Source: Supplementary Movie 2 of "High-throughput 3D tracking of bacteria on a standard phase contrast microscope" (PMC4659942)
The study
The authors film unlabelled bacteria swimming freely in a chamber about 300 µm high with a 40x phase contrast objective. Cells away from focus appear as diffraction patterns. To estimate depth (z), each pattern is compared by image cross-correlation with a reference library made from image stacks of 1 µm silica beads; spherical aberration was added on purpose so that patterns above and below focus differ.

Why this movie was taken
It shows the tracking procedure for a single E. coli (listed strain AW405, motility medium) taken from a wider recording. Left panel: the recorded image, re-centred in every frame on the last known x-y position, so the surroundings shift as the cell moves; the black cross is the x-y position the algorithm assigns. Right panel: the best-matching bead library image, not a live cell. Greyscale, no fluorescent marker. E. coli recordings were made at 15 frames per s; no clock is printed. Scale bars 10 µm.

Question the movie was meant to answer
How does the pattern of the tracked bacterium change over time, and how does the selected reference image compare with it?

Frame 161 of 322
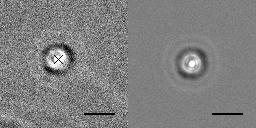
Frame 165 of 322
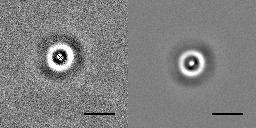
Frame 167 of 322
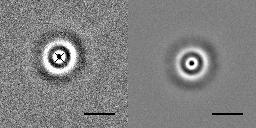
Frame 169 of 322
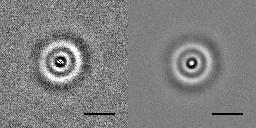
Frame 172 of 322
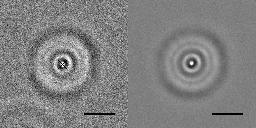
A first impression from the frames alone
A run steepens almost onto the optical axis without a clear stop. The frames show sideways steps falling from about 2.4 µm to 0.5 µm or less per frame while the rings keep widening steadily through the bead series (frames 165, 167, 169, 172, 175). From established knowledge, a full tumble should interrupt progress for about 0.1 s, more than one frame at 15 frames per s, and ring growth would then pause. I infer that the cell turned by several tens of degrees within about 0.3 s while still under power. Rotational diffusion alone would need to be unusually strong over so short a time. Partial unbundling, with one or two motors switching, is a good alternative. A flat track would score this as a stop or tumble.

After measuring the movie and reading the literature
A fast bacterium bends its path, barely slowing
In one video track, a fast-swimming E. coli cell turned about 35 degrees within a few frames until it was heading almost straight along the microscope's viewing axis, probably slowing by about a quarter without a visible stop, which fits a brief, mild tumble, although the cause was not tested.

This concerns 1 bend in 1 cell in 1 recording. The tests that would settle its cause (labelled flagella, cheY mutants, faster filming) cannot be run on these files, so the mechanism is untested.

The bend is real. At frames 163-168 the cell moves sideways 1.9-2.4 um per frame; from 169 to 176 it moves about 1.0 um or less, and almost nothing at 171. The cross stays on the ring centre, and Movie 1, the wider recording of the same cell, shows the same sideways arrest. The rings grow in every frame, in the cell's own image and in the bead reference.

To turn ring size into depth I used depths printed in Fig. 2: 25.9 um (frame 170) and 49.7 um (frame 269), matched by eye. The heading swings from about 40 to about 12 degrees off the optical axis, a turn of 32-39 degrees.

The claim that the cell stayed under power is only partly supported. Speed probably falls from about 51 to 36-38 um/s over frames 168-172, then recovers to 53 um/s. The middle interval is the slowest in 93-96% of simulated draws. Fig. 2d agrees: points near the 25.9 um circle turn orange to orange-red, then yellow. This is the kind of dip the first reader named as refuting, though no stop is seen. Against its importance, frames 178-182 run equally slowly without a sharp bend, and single-step speeds scatter widely, so the dip is not specific. I have no valid base rate for the whole track, because the first calibration failed.

The best explanation, at about 0.65, is an ordinary brief, small-angle tumble. The source paper reports a characteristic tumble time of 0.19 s, allows zero-length tumbles, and finds turning-angle peaks near 25-35 degrees in its faster cells. A published model gives 47 +/- 21 degrees when one filament leaves the bundle. Rotational diffusion (about 0.2) is not excluded for one bend picked from a 21 s track. A pause shorter than one frame would also be blurred into a partial dip.

The event is plotted, though not discussed, in Fig. 2d and Movie 3, and the confusion of axial motion with a stop in flat tracking is a stated motive of the paper. There is no independent repeat: both other movies are the same recording or the same track. The finding is real but ordinary and largely covered by the source paper; what is left is a numerical description of one bend.

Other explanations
1. Bend within a run by passive rotational diffusion (about 0.2). With an assumed Dr of 0.06-0.16 rad2/s, a turn of 33 deg or more in 0.27 s has a probability of about 0.7-14% (my calculation). For one bend picked from 322 frames that is not excluded. It predicts no speed dip, but the dip is not firmly specific. The cheY comparison cannot be made here.
2. A powered bend by partial unbundling with no loss of speed, as the first reader implied (about 0.1). Both ring measurements and the printed colours argue mildly against it.
3. Localisation artefact as the cause of the turn itself (about 0.02): the lateral change is far above the <0.2 um xy error, the cross sits on the rings and Movie 1 agrees. z error could, however, account for the size of the dip.
4. Ordinary speed fluctuation coinciding with the bend (about 0.03 as a separate account).

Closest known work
Nearest: PMC4659942 (opened; the source). Same: this trajectory plotted with speed, and 8,058 turning angles with small turns common in fast AW405 cells. Differs: this event is not discussed. Left as new: only a numerical description of one bend.
PMC8291660 (opened, passages). Model of tumbles with one to four filaments leaving the bundle; mean 47 +/- 21 deg for one filament; compared with Taute et al. Same: about 35 deg lies in that range. Differs: theory.
PMC3329434 (opened, passages). Tumbles as active rotational diffusion, Dr about 2-3.5 rad2/s, mean duration about 0.1 s. Same: partial reorientation in short tumbles. Differs: population statistics, and it describes the cell as not advancing.
PMC3917375 and PMC3747275 (openings only, not opened): flagellar rotation against run/tumble state; simulated slippage and unbundling.

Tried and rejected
A first z calibration failed because the ring tracker had jumped to an inner ring by frame 269 (slope 0.12, speeds near 100 um/s); its turn statistics for the rest of the track are therefore not used, and I have no valid base rate of bends or dips over the whole track. A check replaced it for frames 166-182 only. Exact speed colours from Movie 3 were dropped because the resolution is too low. First attempts to place Movie 2 in Movie 1 gave inconsistent frame lags, so Movie 1 timing is approximate.

